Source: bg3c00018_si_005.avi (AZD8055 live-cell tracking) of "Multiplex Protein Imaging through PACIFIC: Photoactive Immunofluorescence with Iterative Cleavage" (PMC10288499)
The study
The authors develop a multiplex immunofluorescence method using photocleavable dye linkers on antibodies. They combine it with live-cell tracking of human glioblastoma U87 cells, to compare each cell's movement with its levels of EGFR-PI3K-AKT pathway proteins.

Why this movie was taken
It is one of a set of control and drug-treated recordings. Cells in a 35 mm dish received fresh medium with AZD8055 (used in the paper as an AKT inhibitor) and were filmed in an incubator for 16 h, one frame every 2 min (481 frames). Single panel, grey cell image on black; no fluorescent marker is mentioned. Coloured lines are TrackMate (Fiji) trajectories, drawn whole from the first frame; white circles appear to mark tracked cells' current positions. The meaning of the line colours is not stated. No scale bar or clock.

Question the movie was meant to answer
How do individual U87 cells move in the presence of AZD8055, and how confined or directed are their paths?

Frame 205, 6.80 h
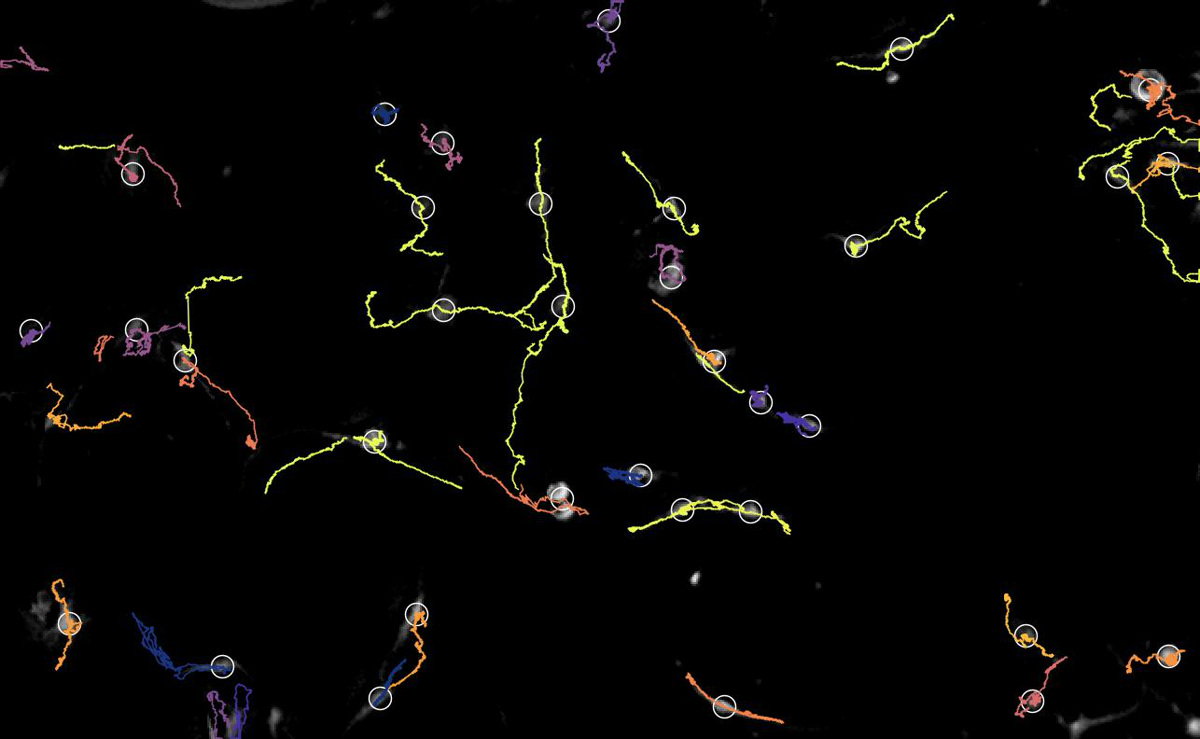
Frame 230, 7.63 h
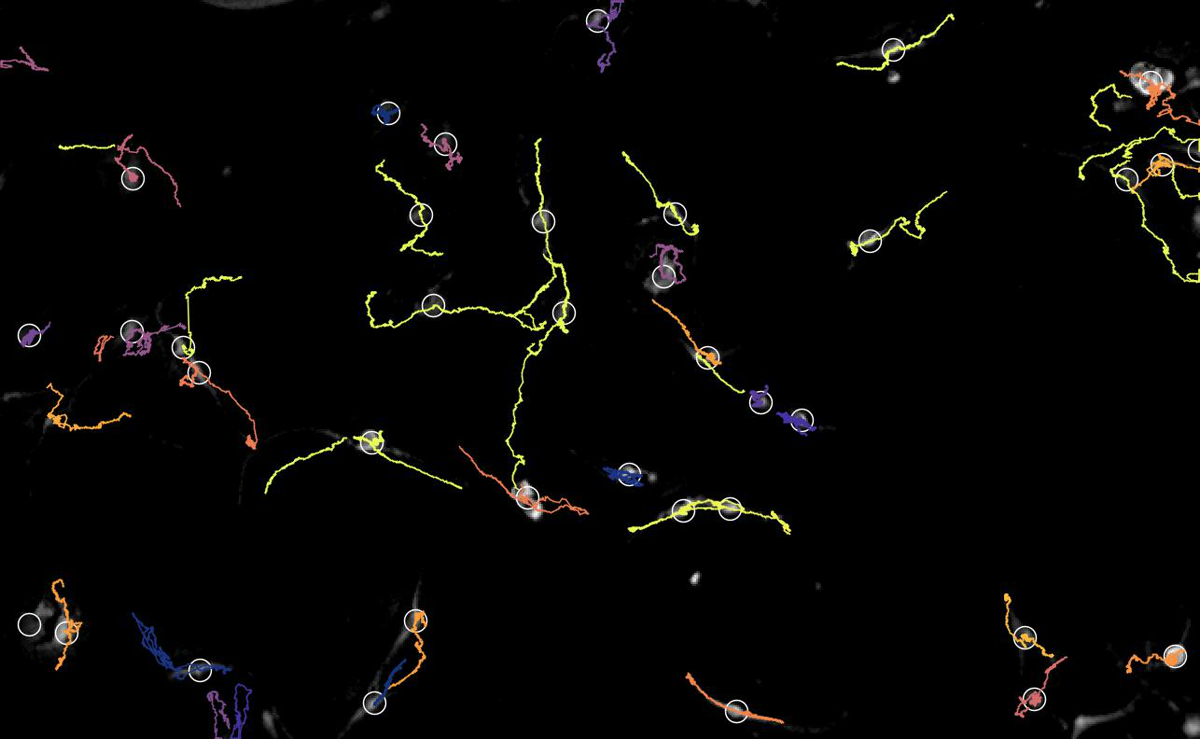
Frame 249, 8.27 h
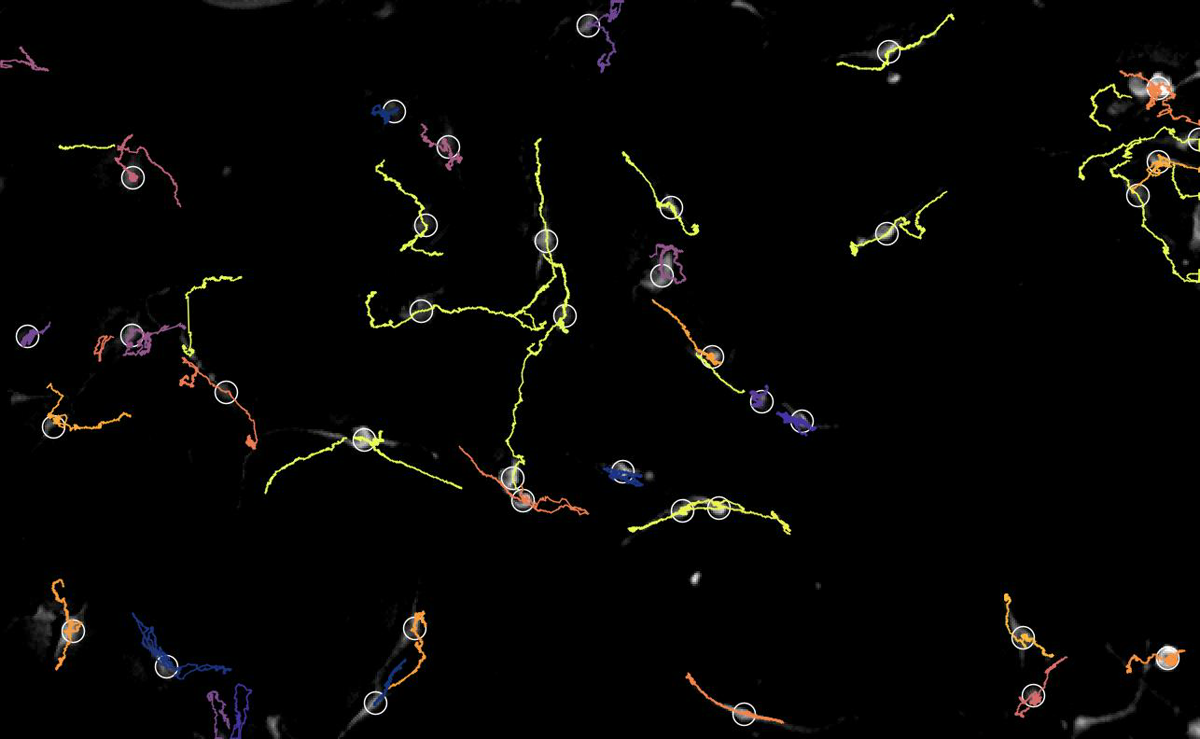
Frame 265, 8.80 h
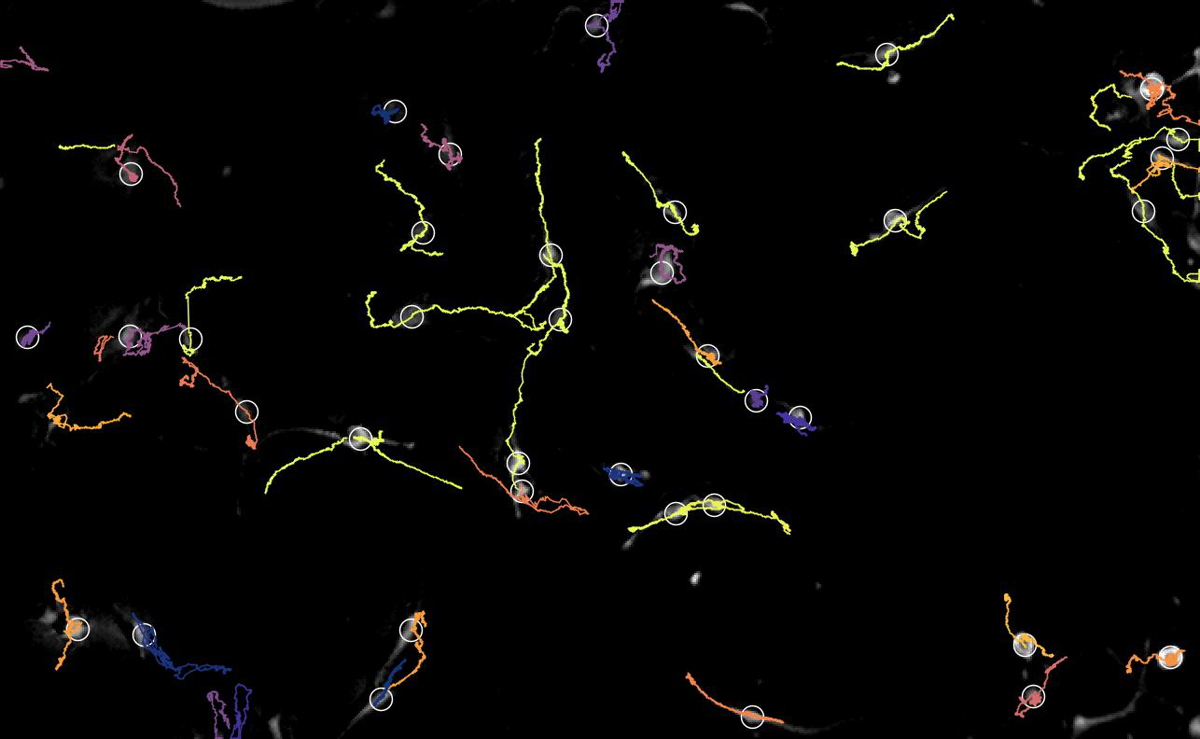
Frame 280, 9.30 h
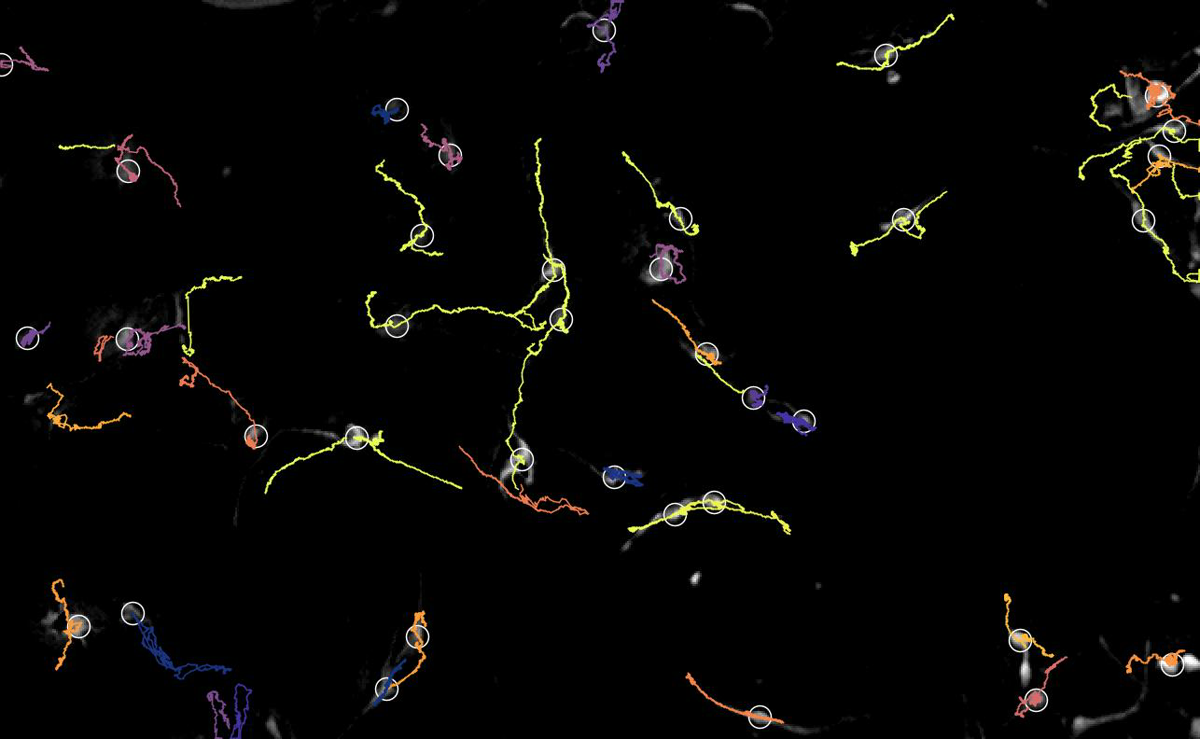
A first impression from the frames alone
Division may be the switch that releases confined cells into directed crawling. Seen: at least five cells stay in tight knots for roughly 7 to 13 h, split or probably split, and one or both products then leave along some of the straightest paths in the movie. The notes treat confined-to-directed switching and division as separate themes, but here they often coincide. Known: mitotic rounding dismantles adhesions and resets polarity. Inference: a cell stalled by balanced or failing fronts may be freed by rebuilding its cytoskeleton, so much of the heterogeneity could reflect cell-cycle phase rather than AZD8055 dose response. Several of these splits were not shown cleanly, and some directed cells never divide.

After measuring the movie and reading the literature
Cells crawl off faster just after dividing
In a movie of drug-treated brain tumour cells, movement away from the spot sped up after 9 of 10 cell divisions, mostly for about two hours rather than lastingly, and an untreated movie showed the same after 5 of 5 divisions but for a shorter time.

A cell about to divide usually loosens its footing, rounds up, splits and spreads again. The first reader suggested that this frees cells that had been stuck. First, what could not be tested: cause and mechanism. There is no adhesion, histone or cell-cycle marker, and cytokinesis was not blocked.

I rebuilt the tracks from the ring markers and checked splits in brightened crops. All five named places contain divisions; I counted ten and left out at least one probable division among tangled tracks.

The core observation holds. Net speed rose in 9 of 10 divisions and straightness in 8 of 10; medians went from 4.6 to 13.9 px/h and from 0.48 to 0.70. Undivided cells matched for confinement gained 2.2 px/h against 9.3 (p<0.001). Straightness did not pass that test in the main window (p=0.053) or with an earlier before-window (p=0.087), but did in a later after-window (p=0.038). Equal-length windows matter, because a net/total ratio favours short tracks such as those of newborn daughters.

'Switch' is too strong. Movement begins to rise in the last hour or two before the cleft, peaks at 22.9 and 16.9 px/h in the first two hours after, then falls to 2.8-8.1. Of 8 daughters followed for at least five hours, only 2 stayed fast throughout. One division released neither daughter; one mother was already directed and her measured daughter was slower. Two of 22 undivided tracks were straight overall (0.69 and 0.88), and one compact bright cell crawled away with no visible split.

The burst does not need the drug: in Control 1 net speed rose in 5 of 5 divisions (p=0.003), but from one to four hours after the split in only 3 of 5 (p=0.13). Erlotinib (2 of 2, p=0.14) and AZD8055+LY2584702 (3 of 4, p=0.14) are too few to decide. Control 2 was not analysed. A longer burst under AZD8055 is an untested lead.

In one division a daughter follows a process that the mother kept through rounding. Sisters pushing apart and faster G1 movement remain live contributors. That cycle phase explains most of the heterogeneity is untested.

The passages read of the paper and supplement, and Figure 5, give only whole-track ratios; supplement figures were not viewed as images. The nearest opened work links speed to cycle phase, with the highest values before division. This is a real, modest new case of a known kind, limited to U87 cells in these movies.

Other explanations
1. Sister separation by cytokinesis and respreading only. For: peak in the first two hours; in Control 1 the 1-4 h net gain is not significant (3 of 5, p=0.13). Against: main movie stays high at 1-4 h (16.3 px/h, p=0.001). Probability it accounts for most of the effect: 0.3. No test here separates it fully.
2. Regression to the mean. Against: matched undivided cells gain 2.2 px/h. Escape without a seen division does occur: 5 of 254 overlapping confined windows, from 3 tracks, led to over 20 px/h. Probability 0.05.
3. Confinement-ratio artefact: short daughter tracks inflate net/total distance and probably the line colours. Fixed windows remove it from my numbers, not from the printed picture. Probability as whole explanation 0.05.
4. Rounding, not division, is the trigger. For: one compact bright cell (f10-66) then crawled off as one cell, with no split seen. One case; a missed split is possible. Probability 0.15.
5. G1 cells are simply faster. Not testable without a phase reporter; 0.3 as contributor.
6. AZD8055-specific effect. Against: Control 1 shows the burst. An effect of the drug on its size or length is untested. Probability that it is required: 0.05.

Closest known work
Nearest opened: PMC7927118 (CellMAPtracer), lineage plus FUCCI tracking of RPE, and lineage tracking of BT549. Same: movement tied to division and cycle phase; in RPE G1 and G2/M are faster than S (10.8, 12.6, 7.8 um/h), with a 'terminal speed jump' in the last hour before daughters appear. Differs: highest speed and directionality are before division; the passages read give no mother/daughter comparison aligned to cytokinesis; no U87, no drug. What is left as new: a cleft-aligned rise and fall of net speed in U87 daughters, with and without AZD8055. The pre-cleft rise in my curve may overlap with its speed jump.
PMC13059114 (opened by passages): FUCCI glioblastoma cells in assembloids, G2/M at least as migratory as G1; 3D, not aligned to division in the passages read.
Not opened, search openings only: PMC7619237 (isomorphic division keeps pre-mitotic shape), PMC9106588 and PMC10104879 (mitotic adhesion loss). Four title/abstract searches in PMC are too few to exclude earlier reports.

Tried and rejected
Lasting switch: not supported, 2 of 8 long-followed daughters stay fast and the hourly median falls back after about 2 h, though few divisions reach late hours. Regression to the mean and short-track inflation: rejected as whole explanations. Drug-only effect: rejected by Control 1. Central bright cell at f10-66: not counted as a division. Unclear or neighbouring new markers were left out.
Limits: clefts timed by eye, not blind; some mothers already rounding in the before window; some tracks in the undivided null may be unrecognised daughters or mothers, such as the tangled upper-right cells; Control 1 includes a messy lineage (about f290); pixel scale between movies assumed from ring size, and the 2 min interval assumed for the others; no multiple-test correction; one field per treatment.

